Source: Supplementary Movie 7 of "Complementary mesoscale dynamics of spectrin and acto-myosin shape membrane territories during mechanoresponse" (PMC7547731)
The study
The authors ask how the membrane skeleton protein βII-spectrin and the actin cytoskeleton are arranged beneath the plasma membrane of cultured mammalian cells, and how each behaves when cells spread, contract, or are stretched, compressed or osmotically shocked.

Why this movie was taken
It is the cell compression test. A mouse embryonic fibroblast on fibronectin-coated glass expresses GFP-βII-spectrin (green) and RFP-actin (magenta). An air-driven silicone (PDMS) piston presses on it from above; the protocol is repeated 2 min compression and 2 min release, with pressure raised in arbitrary steps. The exact press and release times are not printed on the frames. Fluorescence is live TIRF, which shows only the cell base near the glass; DIC (grey) was used to follow piston contact. Columns, left to right: merge, spectrin, actin, DIC. Bottom row: enlargement of the white box. One frame every 5 s, clock 0 to 1010 s. Scale bar 20 µm (top row).

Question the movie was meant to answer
Do spectrin and actin at the cell base change when the cell is pressed and released, and if so where, when and how does each behave?

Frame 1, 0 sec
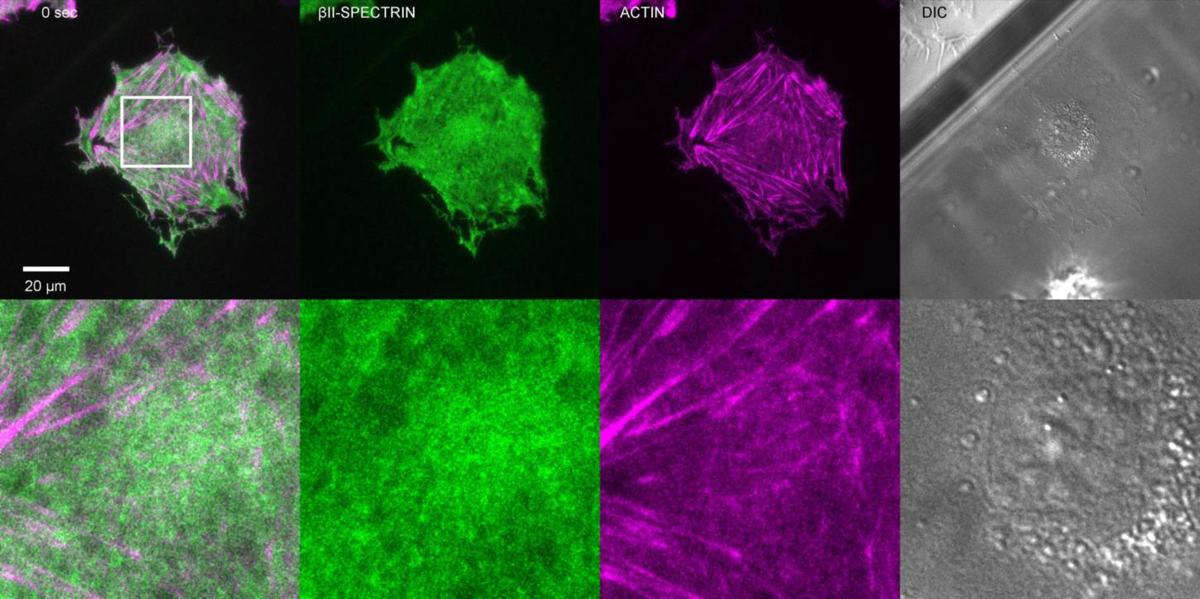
This fibroblast supports its plasma membrane with two linked systems. Actin, bundled with myosin into stress fibres, pulls on integrin adhesions to the fibronectin. βII-spectrin pairs with αII-spectrin into long flexible tetramers that, as known from other work, crosslink short actin filaments and tie them to membrane proteins, making an elastic mesh that can spread load across the bilayer.

At the start the cell is well spread and under tension. Its concave edges between pointed corners are typical of a contractile cell held at discrete adhesions. Thick actin bundles line the periphery, and several converge on one lateral anchor. Under the nucleus, which DIC places in the enlarged region with granular organelles packed beside it, the actin is sparser, with only thin, short filaments. Spectrin is nearly complementary: it fills the membrane between bundles and is densest as a fine, continuous mesh under the nucleus, with no obvious holes or clusters.

The piston will push the stiff nucleus down onto this actin-poor, spectrin-rich base, so this is probably where load will concentrate. Nothing here shows deformation yet, so I take it as the resting baseline, although the straight edge in DIC, probably the piston's, does not establish contact. TIRF reports only the basal cortex, so membrane lifting off the glass could mimic protein loss.

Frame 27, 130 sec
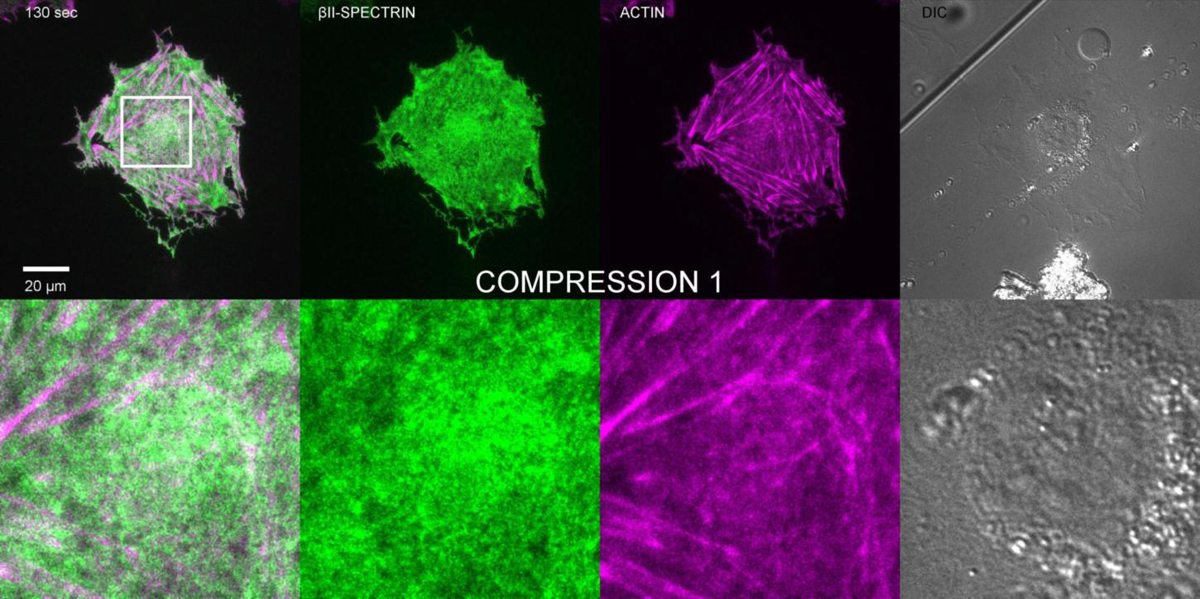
The cell is now under its first compression, and its basal skeleton is carrying the load without breaking. The piston's debris starts to sharpen in DIC at 80 s and is sharp at 85 s, so the press began near 80 s and the 0 s image was indeed a pre-contact baseline. The nucleus then looks smoother and slightly broader inside its ring of organelles, which suggests mild flattening, although the piston also alters DIC contrast.

Beneath it, spectrin stays a continuous mesh with no holes or clusters. As the press lands, spectrin signal under the nucleus steps up by about 5% while the surrounding base hardly changes. A rise this local and quick probably means membrane pushed slightly closer to the glass rather than recruitment, although focus sharpens at the same moment. The main stress fibres keep their anchors. A thin actin arc now skirts the nuclear edge, but it was already there at 20 s, so ordinary actin turnover, not the press, likely started it. This pressure is apparently below what either network needs to reorganise.

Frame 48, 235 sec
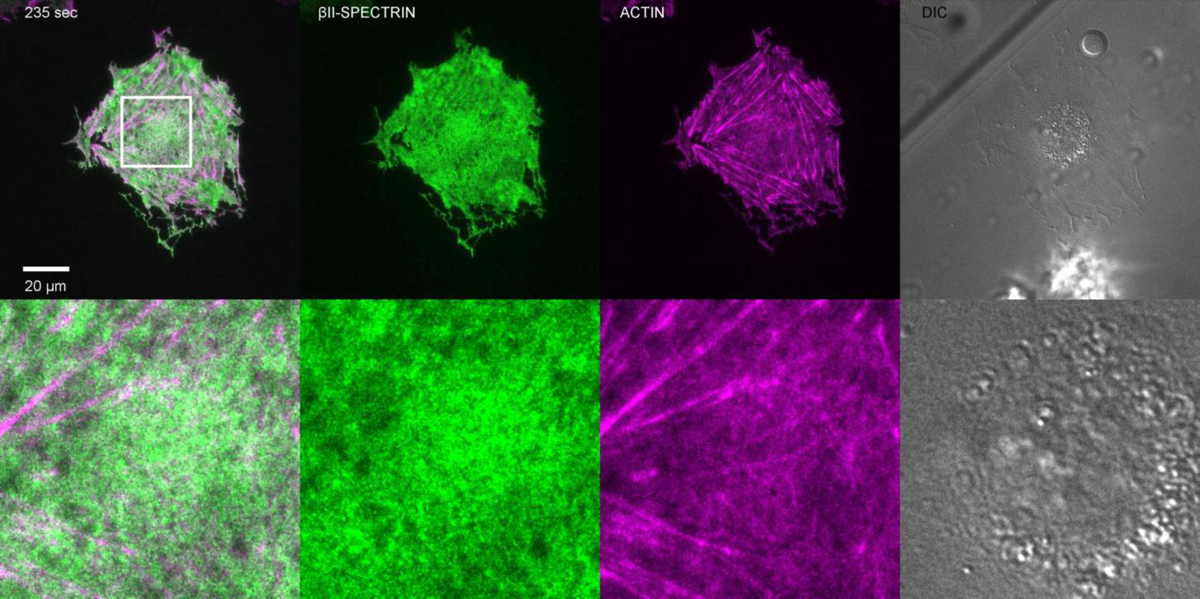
The cell has been released from the first press, and its basal skeleton comes through with no lasting damage. The piston's debris starts to blur in DIC at 160 s and is clearly blurred by 165 s, so the load came off near 160 s. Vesicles then stand out over the nucleus and its outline is less distinct, which fits the cell regaining height, although lifting the piston also changes DIC contrast.

Spectrin remains a continuous mesh under the nucleus, and the main stress fibres keep their anchors. At release, spectrin signal under the nucleus steps down by about 3% while the surrounding base does not dim. This mirrors the small step up at loading and supports membrane moving toward and away from the glass. The signal then creeps back by 235 s with no load on, so slow membrane resettling or ordinary fluctuation of the mesh must add to it.

The thin actin arc along the nuclear edge persists at 180 s, fades from about 200 s and is mostly gone by 235 s. This lag suggests gradual disassembly or slackening rather than elastic recoil. Membrane lift-off is unlikely, because spectrin stays bright there. Having predated the press, the arc may simply be turning over.

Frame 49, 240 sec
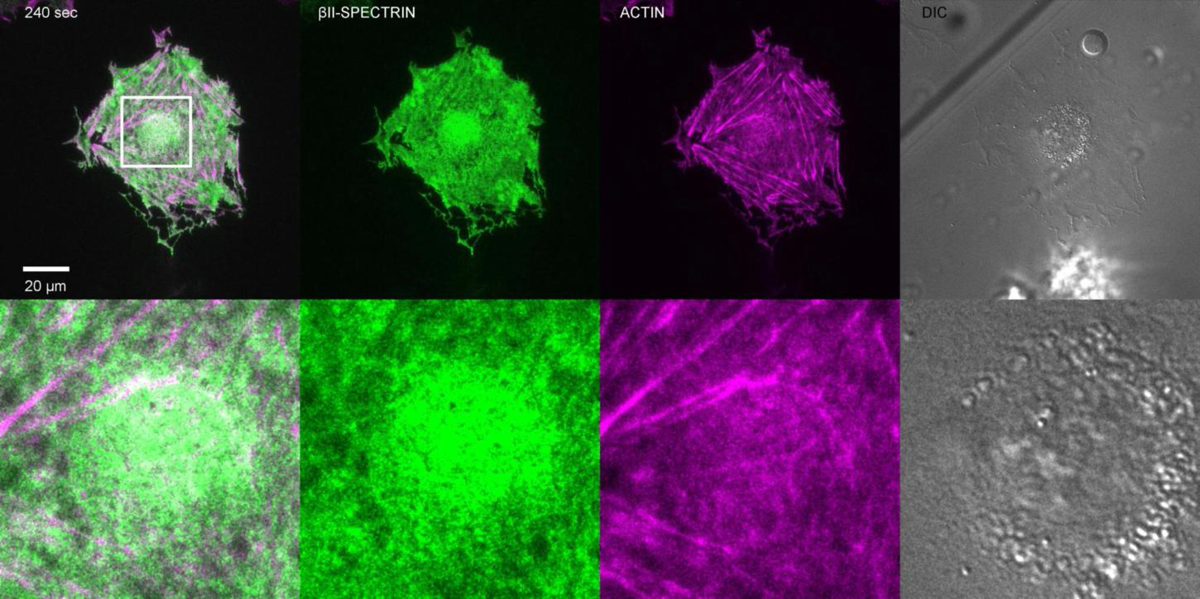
The nucleus has probably just been driven down onto the cell base by the start of the second, stronger press. Within one 5 s interval, spectrin under it brightens into a sharply bounded, nucleus-sized disc of about 190 µm². DIC has not yet changed from 235 s and the piston is still blurred, so that exposure probably preceded contact; nuclear flattening is inferred from the base, not seen.

Actin also brightens, by about 15% under the nucleus and most clearly at its margin, where the fibre from the lateral anchor thickens and bends along the nuclear edge and a faint arc continues around it. A rise in both proteins this fast fits cortex, and perhaps soluble protein, being squeezed into the TIRF field, with existing filaments pressed against the rim; new assembly or recruitment could contribute but is not needed. It looks like a much larger version of the small step at the first press.

The spectrin mesh shows no large hole, and the peripheral stress fibres keep their anchors, so the response is confined to the nuclear footprint.

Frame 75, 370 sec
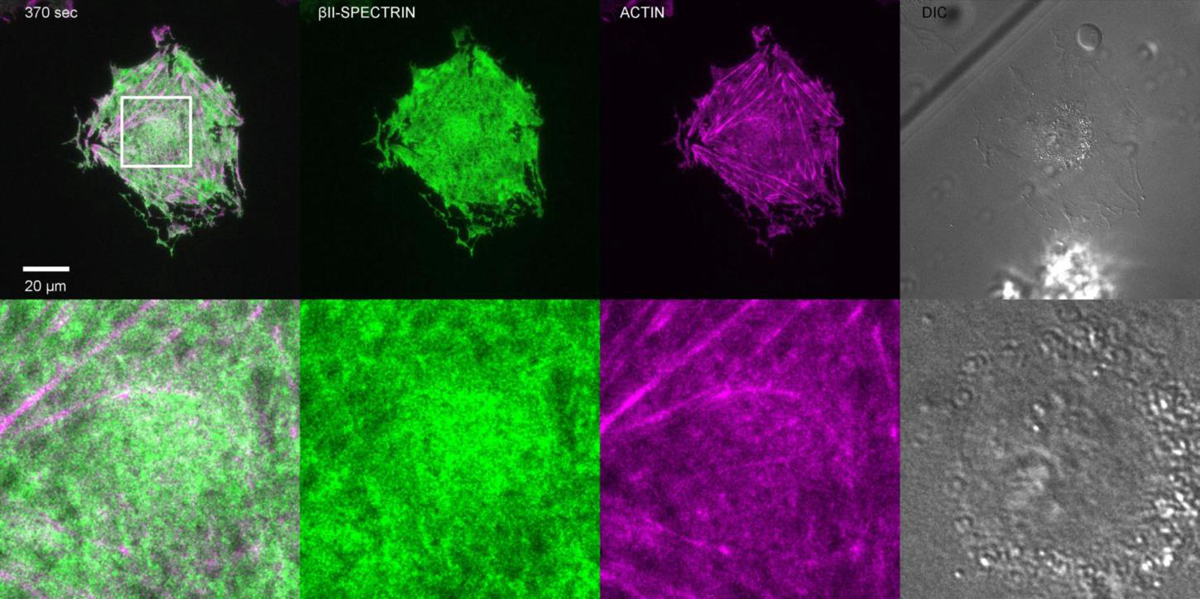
Under the second press the cell builds a transient actin response around and beneath its nucleus, then dismantles it after release. Spectrin's nuclear disc was there at the outset, but actin puncta appear only by 260 s, multiply by 285 s and merge by 305 s into clumps. They are densest on the nuclear rim beside the fibre from the lateral anchor, and also scattered across the spectrin disc. That delay of tens of seconds favours local polymerisation over squeezing alone, though bunching of existing filaments is possible. In fibroblasts and other cells, force-triggered calcium entry assembles perinuclear actin through the formin INF2 [PMC5140269; PMC12868199], a possible trigger here, although that actin forms at the ER and nuclear envelope rather than the basal membrane.

Meanwhile the spectrin disc shrinks by about a quarter under sustained load, so spectrin is not purely passive.

The load comes off near 320 s. The disc collapses within that 5 s, one frame before the piston blurs in DIC. Actin dims at once too, but puncta linger and are nearly gone by 350 s. By 370 s the mesh is continuous, a thin actin arc again follows the nuclear edge, and the stress fibres remain anchored, so this response is reversible.

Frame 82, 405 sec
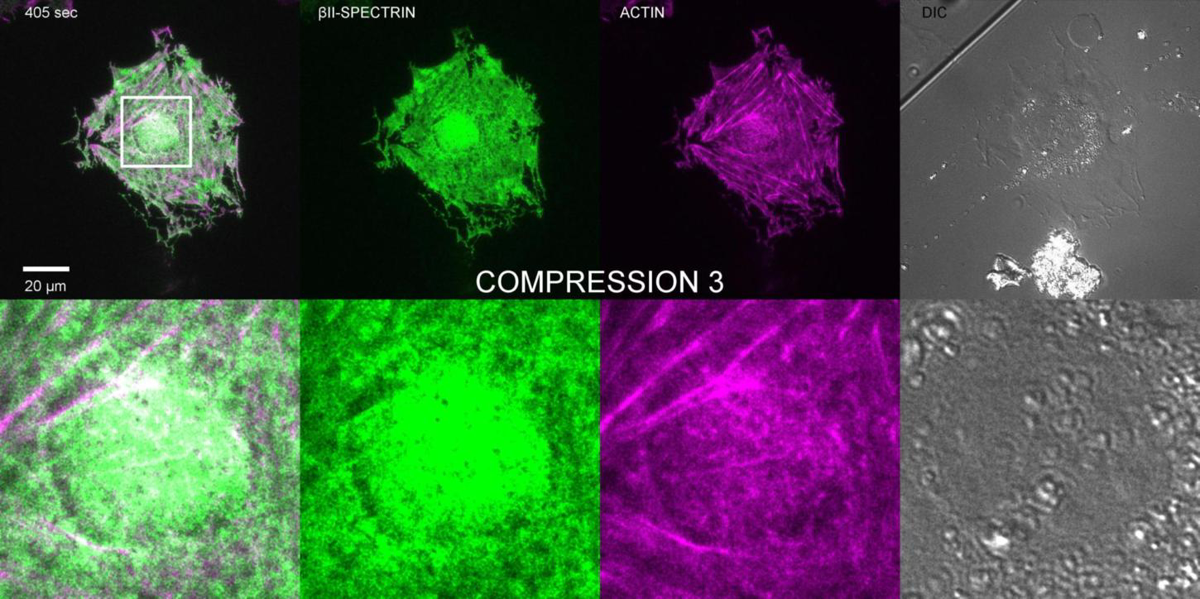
The third press has just driven the nucleus onto the cell base, and spectrin again responds before any marked actin build-up. Up to 395 s the mesh is continuous and quiet. By 400 s both proteins brighten within one interval under the nucleus. The piston is still blurred in DIC then and sharp at 405 s, which supports reading the similar jump at 240 s as the onset of press two. Defocus softens the 400 s spectrin image.

By 405 s spectrin forms a sharp, nucleus-sized disc, now dotted with small gaps and partly bordered by a darker rim. The gaps are not obviously filled with actin, so they may be pits, trapped organelles or local membrane lift-off rather than torn mesh. The display is saturated, hiding density within the disc.

Actin stays filamentous, brightest where the anchored fibre meets the nuclear edge, without the clumps of press two. In DIC the nuclear area looks smoother, with organelles more spread out, consistent with flattening. Peripheral stress fibres hold.

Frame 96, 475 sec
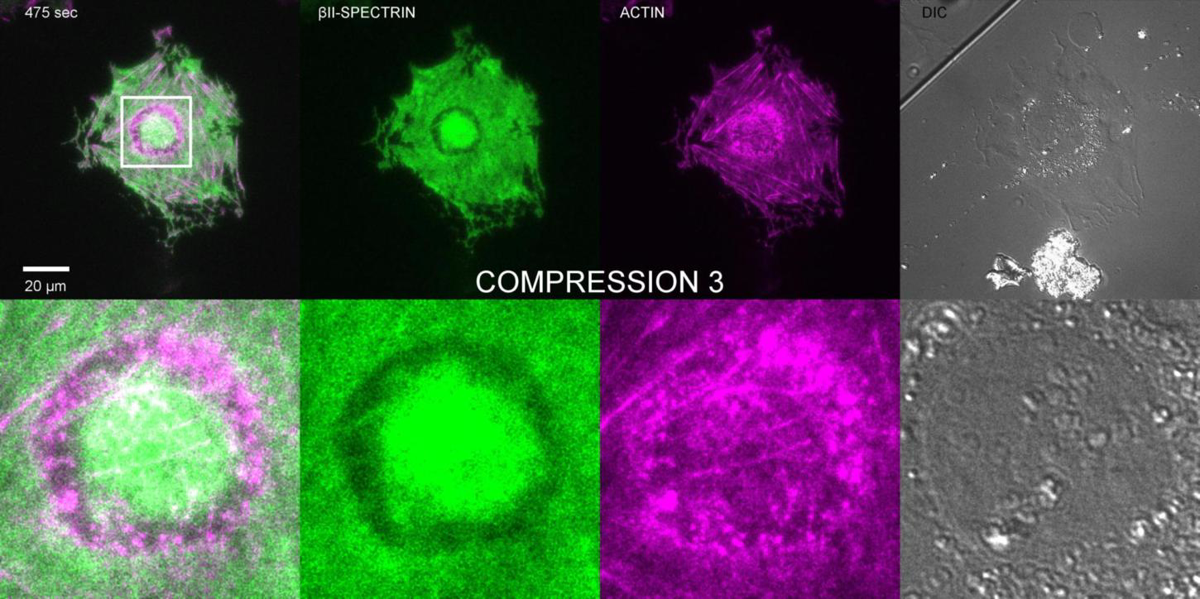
The cell is sorting its two networks into complementary zones around the compressed nucleus: a spectrin-rich centre inside an actin-rich ring. The partial dark rim of 405 s was the start of this. By 415 s spectrin thins around the nuclear edge as small actin puncta appear there. These grow through 430 and 450 s and largely merge by 465 s, while the spectrin disc loses about a third of its area and its surrounding gap widens and deepens until 470 s.

In the gap, spectrin falls while actin rises, and opposite changes in one place cannot come from membrane height alone, although pockets dark in both channels could be lifted membrane or trapped organelles. Probably spectrin is displaced or unlinked where the nuclear edge strains the cortex most, and local polymerisation reinforces it, although bunching of existing filaments could contribute. As in press two, spectrin redistributes under load.

At 475 s the clumps look dimmer and finer, but focus shifts across the whole cell and softens the peripheral fibres too, so this does not show disassembly under load. Spectrin's disc edge and small gaps cannot be judged then. Peripheral fibres hold.

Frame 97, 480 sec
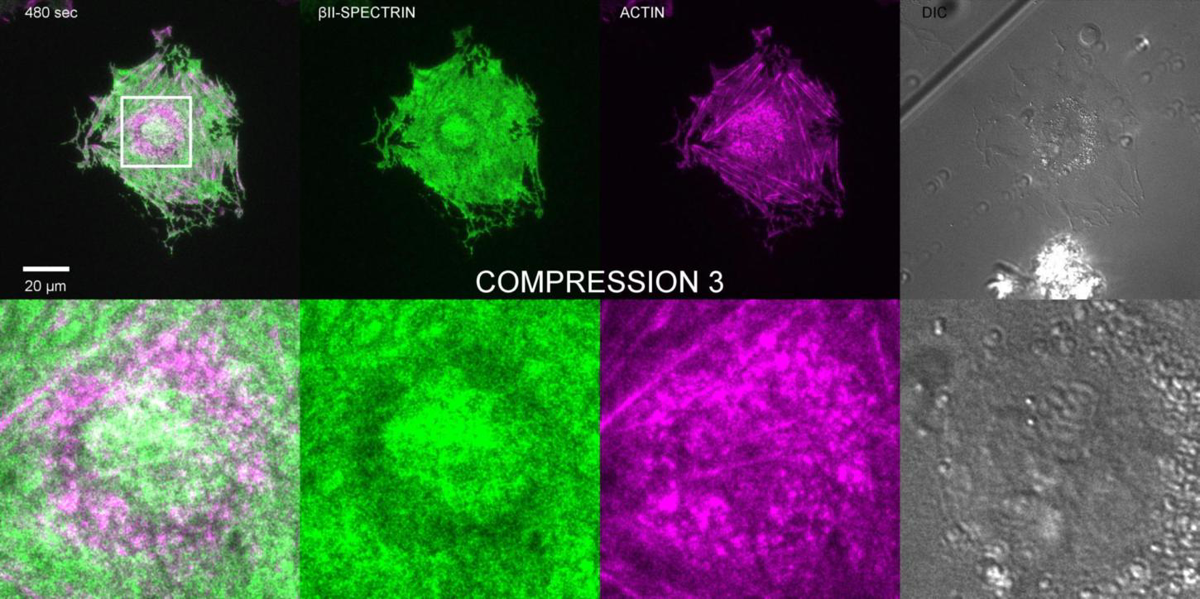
The cell has just been unloaded from the third press, and its base recovers in two steps: a fast mechanical one, and a slower one that has barely begun. The piston edge and debris blur in DIC between 475 and 480 s, while organelles crowd back around the nucleus, fitting the nucleus rounding up. Within that same 5 s, spectrin's saturated disc dims to a smaller, ragged patch. Loss this fast probably reflects membrane and cortex, perhaps with soluble protein, springing out of the TIRF field. Spectrin is in better focus now, so blur does not explain the dimming.

The sorted pattern outlasts the force. Spectrin stays thinner around the remaining patch, though the gap is shallower and less sharply bounded, and actin puncta persist there and extend inward beneath the nucleus. This supports real molecular rearrangement, with actin clumps needing turnover to clear, although slow membrane re-settling could prolong the gap. Peripheral stress fibres remain anchored.

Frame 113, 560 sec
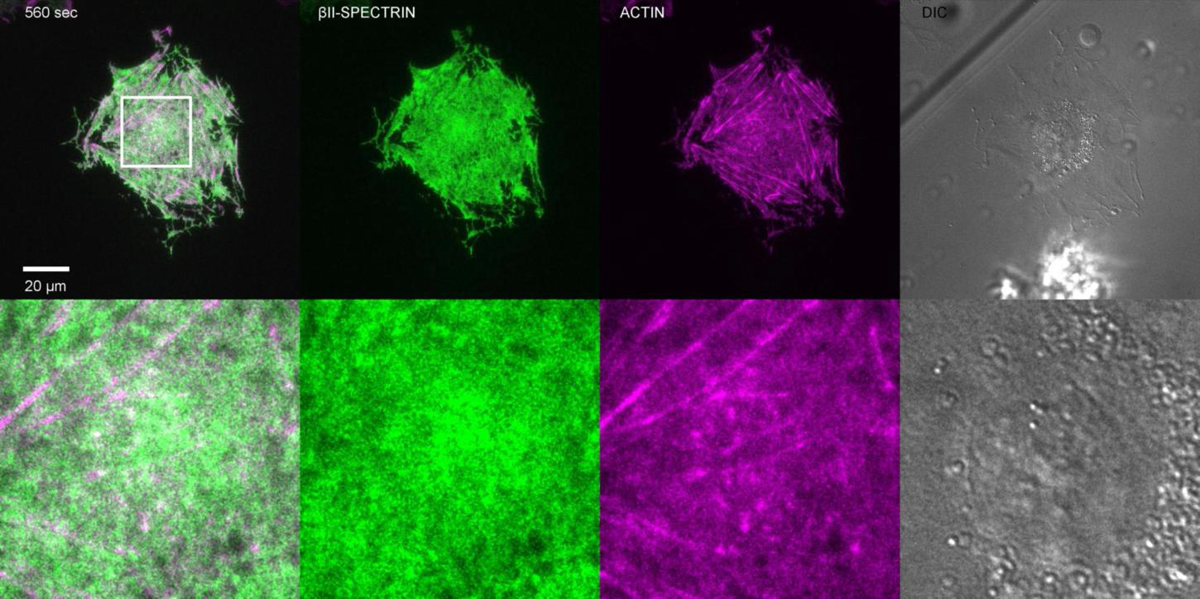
The unloaded cell re-blends its two networks, and most of the repair is over within 15 s. By 495 s the actin clumps have nearly all dissolved and spectrin has largely refilled its gap; by 505 s no ring remains. My 480 s reading of a slow second step therefore overstated the delay.

Clumps that vanish this fast were probably short-lived assemblies sustained by load, although cortex lifting out of the TIRF field could contribute. Spectrin crossing a gap a few micrometres wide so quickly suggests elastic relaxation of a still-connected mesh, or membrane resettling, more than new synthesis. Only a mild central enrichment and a small dim patch near the nuclear edge remain.

Actin finishes more slowly: a haze beside the lateral anchor's fibre thins until about 520 s, exposing fine straight filaments under the nucleus. Sparse puncta there by 545–560 s, with the piston still out of focus, probably reflect ordinary turnover. Peripheral stress fibres keep their anchors, so even this sorting was reversible.

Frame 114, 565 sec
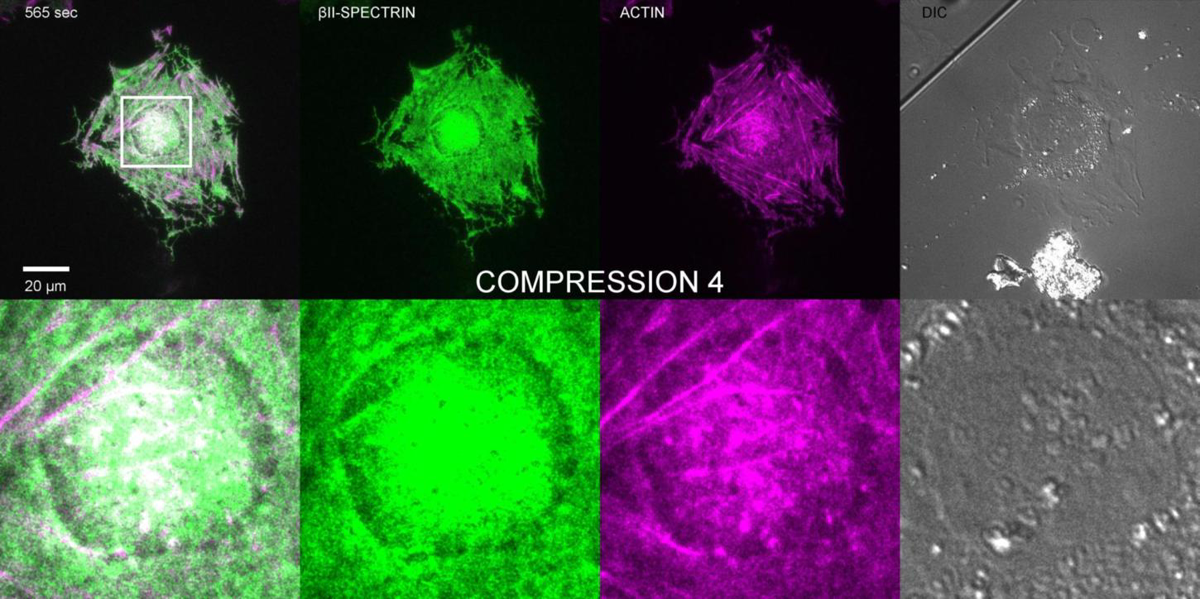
The fourth press has just flattened the nucleus onto the cell base, and the spectrin ring that press three took 10–15 s to trace is already traced within one 5 s frame, although still thin and shallow. The caption marks the press and the piston debris comes into sharp focus, while the organelle ring opens widely, so the nucleus has probably spread further, as expected if the pressure is higher.

Spectrin saturates beneath the nucleus, dotted with small gaps, inside a nearly complete but only slightly depleted ring. Actin brightens there too, partly along filaments and puncta already present at 560 s, which favours cortex being squeezed into the TIRF field over new assembly.

In the ring both proteins dip together by about a tenth, though fibres from the lateral anchor still cross it and a few puncta dot its edge. Local membrane lifting where the cortex bends around the nuclear edge could therefore start the gap, more than I allowed at 475 s. Spectrin displacement is another possibility: in other cells βII-spectrin prefers flat membrane and is sparse where it curves strongly [PMC12699370]. Peripheral stress fibres hold.

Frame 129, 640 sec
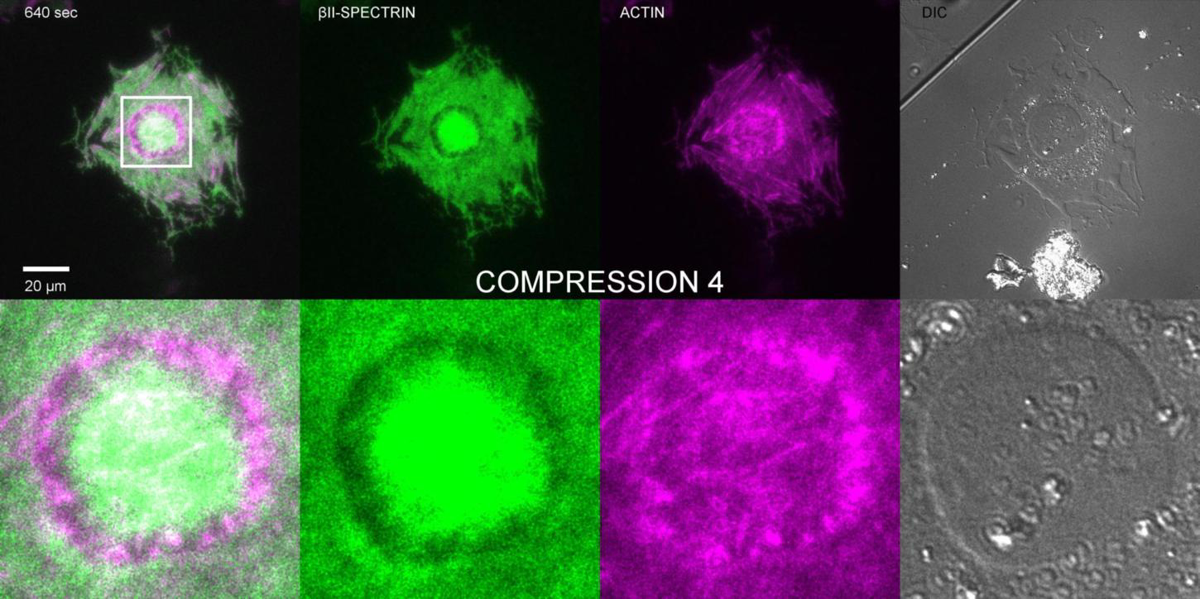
Under sustained load, the cell deepens its spectrin-depleted ring and fills it with actin, working from the nuclear edge inward. The gap was traced at once but keeps losing spectrin for about 35 s, until 600 s. By 580 s actin puncta line its outer margin, and by 590–600 s they thicken into a nearly continuous chain of clumps. By 615–630 s the chain has broken into smaller clumps and puncta that reach further under the nucleus, while the spectrin disc shrinks and its gap widens inward.

From about 575 s actin rises in the gap while spectrin still falls, so lifting alone cannot explain the spectrin loss. Local polymerisation at the strained rim, with spectrin displaced or unlinked, fits better, although bunching of existing filaments could contribute.

In DIC the nuclear outline grows smoother and clearer, consistent with continued flattening. Fibres from the lateral anchor persist through 630 s. At 640 s both fluorescent channels are defocused, so the dimmer actin need not be disassembly.

